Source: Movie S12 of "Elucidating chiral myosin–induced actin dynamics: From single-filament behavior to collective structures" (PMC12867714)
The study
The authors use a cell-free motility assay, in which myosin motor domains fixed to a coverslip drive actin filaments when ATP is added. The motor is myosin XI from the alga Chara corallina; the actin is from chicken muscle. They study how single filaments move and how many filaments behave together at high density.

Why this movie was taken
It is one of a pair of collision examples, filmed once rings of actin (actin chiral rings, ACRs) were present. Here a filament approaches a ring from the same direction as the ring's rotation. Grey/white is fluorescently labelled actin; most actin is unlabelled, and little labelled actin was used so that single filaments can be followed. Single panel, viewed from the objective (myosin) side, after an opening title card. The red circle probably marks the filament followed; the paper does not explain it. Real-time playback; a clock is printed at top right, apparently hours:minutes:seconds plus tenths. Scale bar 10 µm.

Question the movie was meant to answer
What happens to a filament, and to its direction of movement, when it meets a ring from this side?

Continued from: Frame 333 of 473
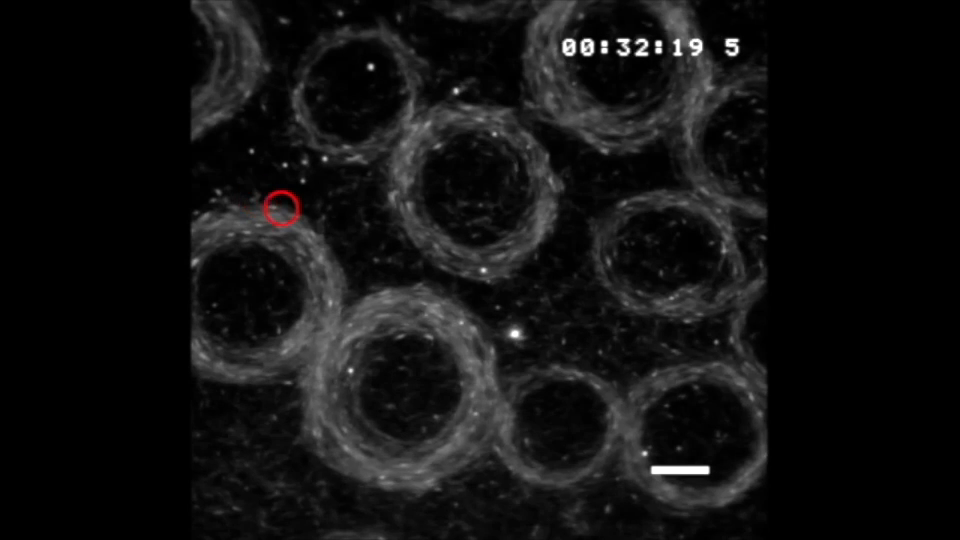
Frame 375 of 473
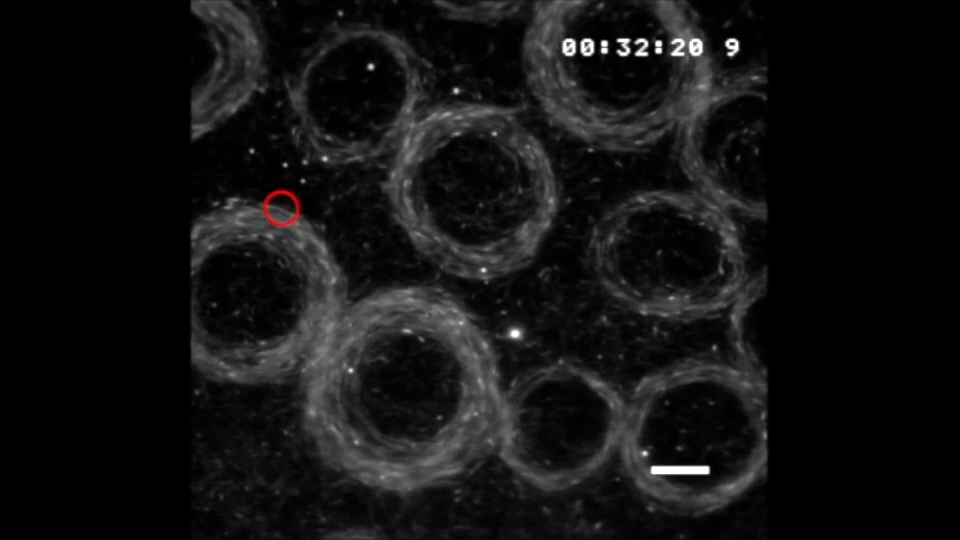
The circled filament moves with the target ring's outer band, rather than crossing it or leaving straight ahead. It stays visible as a short streak that glides about 4 µm in 1.4 s, near 2.9 µm/s, and its path tilts about 20° downward with the rim. This is the outcome expected if its polarity matches its neighbours', so the motors drive them all the same way. Behind it, a second labelled filament that had headed more steeply toward the same rim turns to run along it too.

The large ring's inner rim shows that not every filament shares the flow. The counterclockwise filament and the clockwise one meet head-on there, overlap at about 32:20.2–20.6 and probably pass, each keeping its direction. Side-by-side traffic in both directions is possible, and in the authors' movie of another ring about a tenth of filaments run counter to the rest.

At the top of the middle ring, a thin strand projects outward nearly along the tangent, so filaments may leave as well as enter. The thin small ring beside the large one becomes more angular, probably because its few filaments make a softer band.

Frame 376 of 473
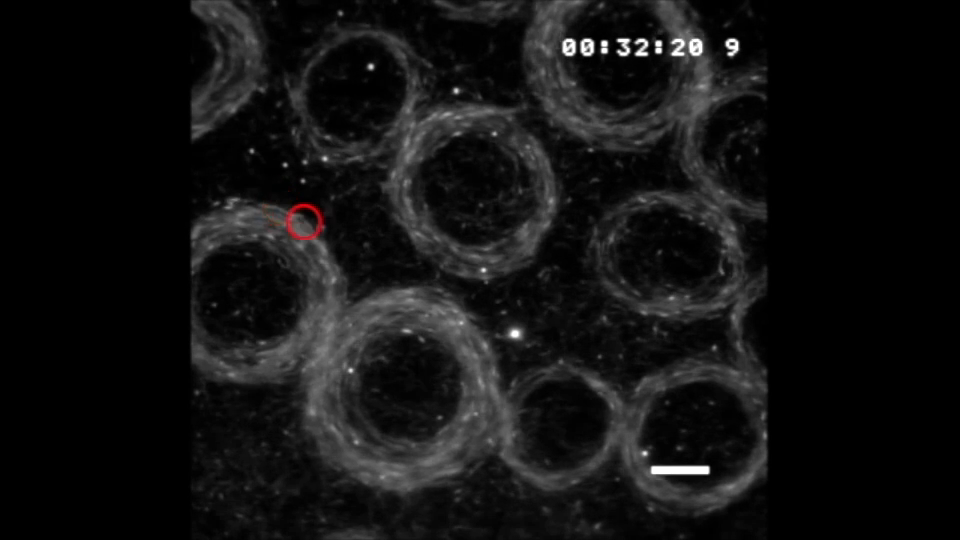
The actin and myosins have not visibly changed: the printed clock does not advance, and the ring bands, the filaments in the hollows and the strand projecting from the middle ring all keep their places. Only the marker moves, about 4.6 µm clockwise and down along the target ring's outer edge, which is a repositioning rather than gliding.

The followed filament now lies at the marker's trailing side. The marker's step heads a little under 30° downward, as the falling rim does, where a straight path would have left the ring. That favours the newcomer turning with its neighbours, as expected if the motors drive filaments of matching polarity around a shared curve. Its speed since contact, 2.5–2.9 µm/s, is close to its speed before it touched the ring and to that of the band, so joining the margin does not noticeably slow it.

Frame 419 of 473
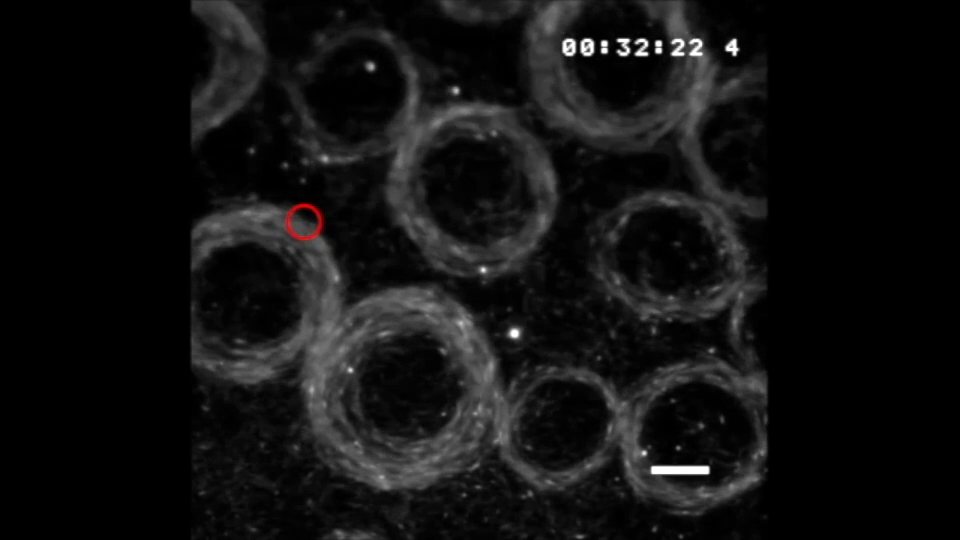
The circled filament keeps following the target ring. It glides about 3.1 µm in the first second, again near 2.9 µm/s, along the falling rim, and no streak emerges outside along the old heading. Motors and aligned neighbours are therefore probably carrying it around the curve. In the last third of a second the image softens as focus is lost, and the streak can no longer be told from the band.

At the large ring's inner rim, the two filaments that met continue in opposite directions at about 3 µm/s. The encounter therefore reversed neither of them, if they did pass as I think.

The strand at the top of the middle ring first lengthens to span most of the gap toward its upper neighbour. Its later fading coincides with the loss of focus, so withdrawal cannot be claimed. The small ring beside the large one stays angular, and the thin upper-left ring becomes more angular too, before the focus changes. Thin bands therefore seem easily deformed, although the cause is a guess.

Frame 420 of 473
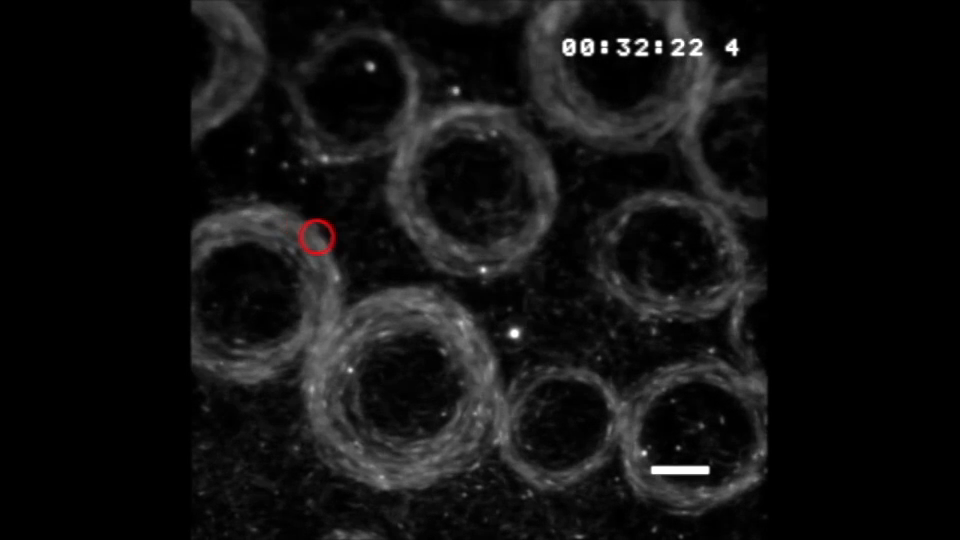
The actin rings themselves are unchanged, since the printed clock does not advance and the bands and hollow filaments keep their places. Only the marker moves, about 3.7 µm further clockwise and down along the target ring's outer edge, again a repositioning rather than gliding.

The marker's heading has now steepened from a little under 30° to about 50° below horizontal. It is placed by hand, so the angle is rough, but the filament's own track up to the loss of focus also bends with the rim. Two successive turns in the sense of the curve argue for sustained travel with the band rather than a single deflection, with motors propelling the filament alongside neighbours of probably similar polarity.

The marker's step averages about 2.5 µm/s, close to the filament's speed before and after contact, so there is no clear sign of slowing within the band.

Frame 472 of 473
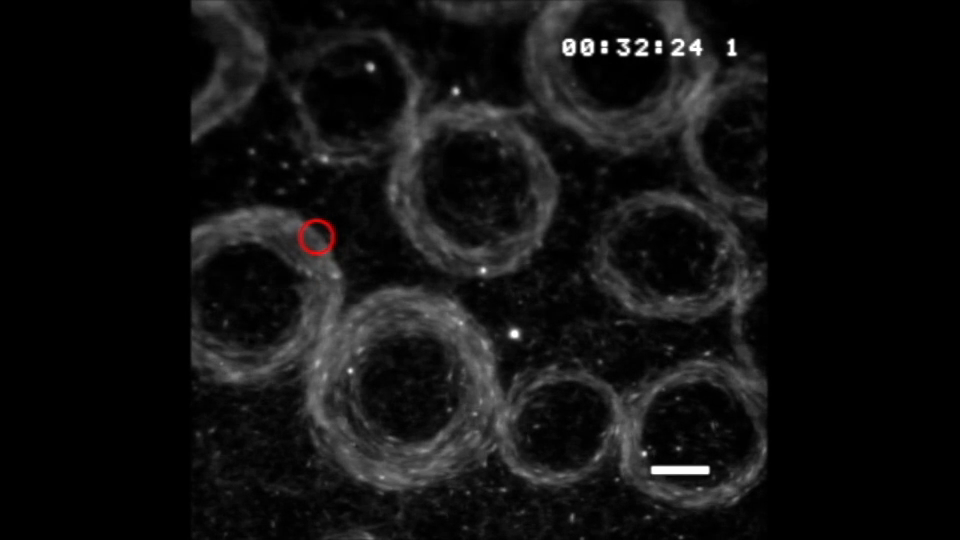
The circled filament most likely ends the movie travelling in the target ring's outer band. A faint patch in line with its earlier track advances about 3 µm further around the rim, at roughly 2 µm/s. The image is softer now, so its identity is probable rather than certain. No labelled streak leaves the rim on a straight course. The simplest reading is that the newcomer's polarity matched the flow, so the motors kept driving it the same way and its neighbours only had to bend its path. It has gone roughly 50° around the ring since contact, so capture over a whole turn remains unproven.

The bands stay in place while their edges remain active. A thin strand is again clear at the top of the middle ring, reaching toward its upper neighbour, so exchange between rings remains possible. The thin upper-left ring stays angular, while the small ring beside the large one eases somewhat, fitting my guess that bands with few filaments are easily deformed.

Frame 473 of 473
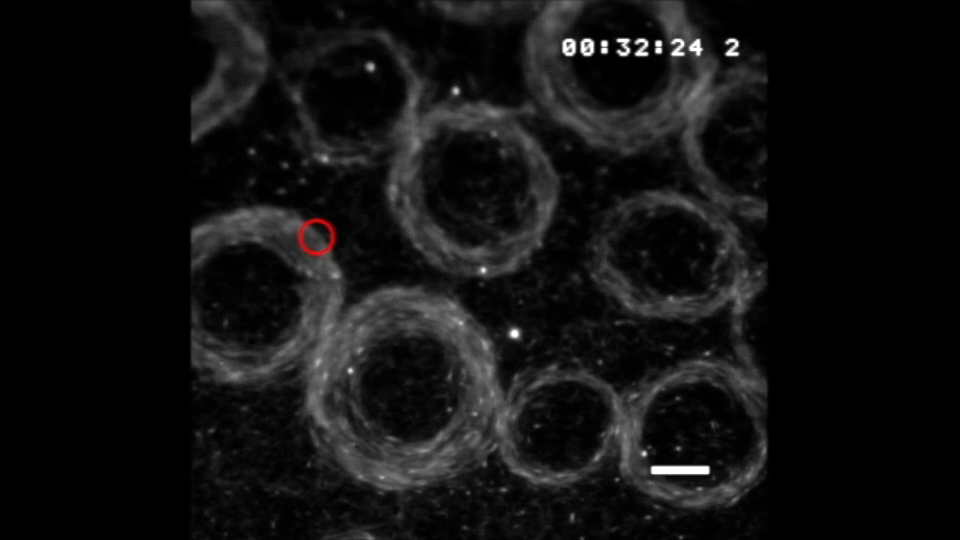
The motors have had only 0.1 s to act, and the system is essentially unchanged: the bands, the filaments in their hollows and the strand between the middle ring and its upper neighbour keep their places. At 2–3 µm/s a filament would glide just 0.2–0.3 µm, too little to resolve here, so this step cannot show whether the circled filament stays in the target ring.

The movie therefore ends with the newcomer probably keeping its direction of travel and following the ring's outer rim, as expected if its polarity matches the flow. Its own clockwise bias could account for part of the later curve, but not for the counterclockwise flattening just after its tip dipped into the rim. That step points to contact with the aligned band. In the authors' companion movie, a filament arriving against the rotation is captioned as repelled without incorporation, which fits a role for the direction of travel.

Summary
*Chara* myosin XI motors, fixed to the glass, hydrolyse ATP and push actin filaments, each in a direction set by its polarity. By the first view of actin (about 32:14.5 on the clock), dense filaments already formed closed rings 25–35 µm across. The rings held their places until 32:24.2 while most labelled filaments in every band moved clockwise at about 2–3 µm/s and a few ran the other way, so these are moving structures kept in shape by continuous traffic. The rings' formation was not shown.

The circled filament approached the target ring at about 2.5 µm/s, then ran clockwise just outside its rim (about 32:15.5–18). At about 32:18.1–18.4 its leading tip dipped into the rim, after which the filament flattened and slid along the outer edge. It stayed visible there, at 2.5–2.9 µm/s, until focus softened at about 32:22.2; a faint patch in line with it continued around the rim to the end. Elsewhere, a filament in the middle ring's hollow ran into the inner rim and turned to join the flow. Two filaments in the large ring's hollow met, slid past each other and met again at the rim, one of them running counterclockwise.

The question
Largely answered for this one filament. It keeps its direction of travel and nearly constant speed, meets the ring at its edge, aligns and continues with the outer band. It does not reverse, rebound or cross. Frames 182–289 show the approach, 290–305 the dip and alignment, and 305–410 the resolved travel along the rim; frames 420–473 are softer and only probable. The ring turns clockwise, so the approach was with the rotation. The counterclockwise flattening after the dip is against the filaments' usual clockwise curving, so contact with the band probably caused it; built-in curvature may help with the later, gradual turn. The authors' companion movie, captioned as a filament arriving against the rotation and repelled, suggests that direction of travel matters. Still unproven are capture over a full turn, since it was followed for only about 50°, and the filament's polarity, which no marker reports.

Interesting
1. Touching rings stay separate for about 10 s, as the target ring and its large neighbour do, although both turn clockwise and so run in opposite directions where they touch. The opposed flow is measured; that it hinders fusion is a guess. Longer recordings, and an attempt to bring rings of opposite rotation together, would test it.

2. Rings also carry a minority of filaments against the flow. One turned counterclockwise on reaching the large ring's inner rim and appeared to pass a clockwise filament head-on without reversing. I am confident of the opposite motions, less so that they passed rather than rebounded. The angle of arrival may decide the direction in which a filament is aligned; scoring many arrivals by angle would show this.

3. Ring margins seem leaky. Filaments entered from outside and inside, and a strand from the middle ring's top was present by frame 375, spanned most of the gap to the upper neighbour near 395 and was clear again by 445–472. I am moderately sure of the strand, unsure of exchange. Rings preformed with differently labelled actins and then allowed to touch would show transfer.

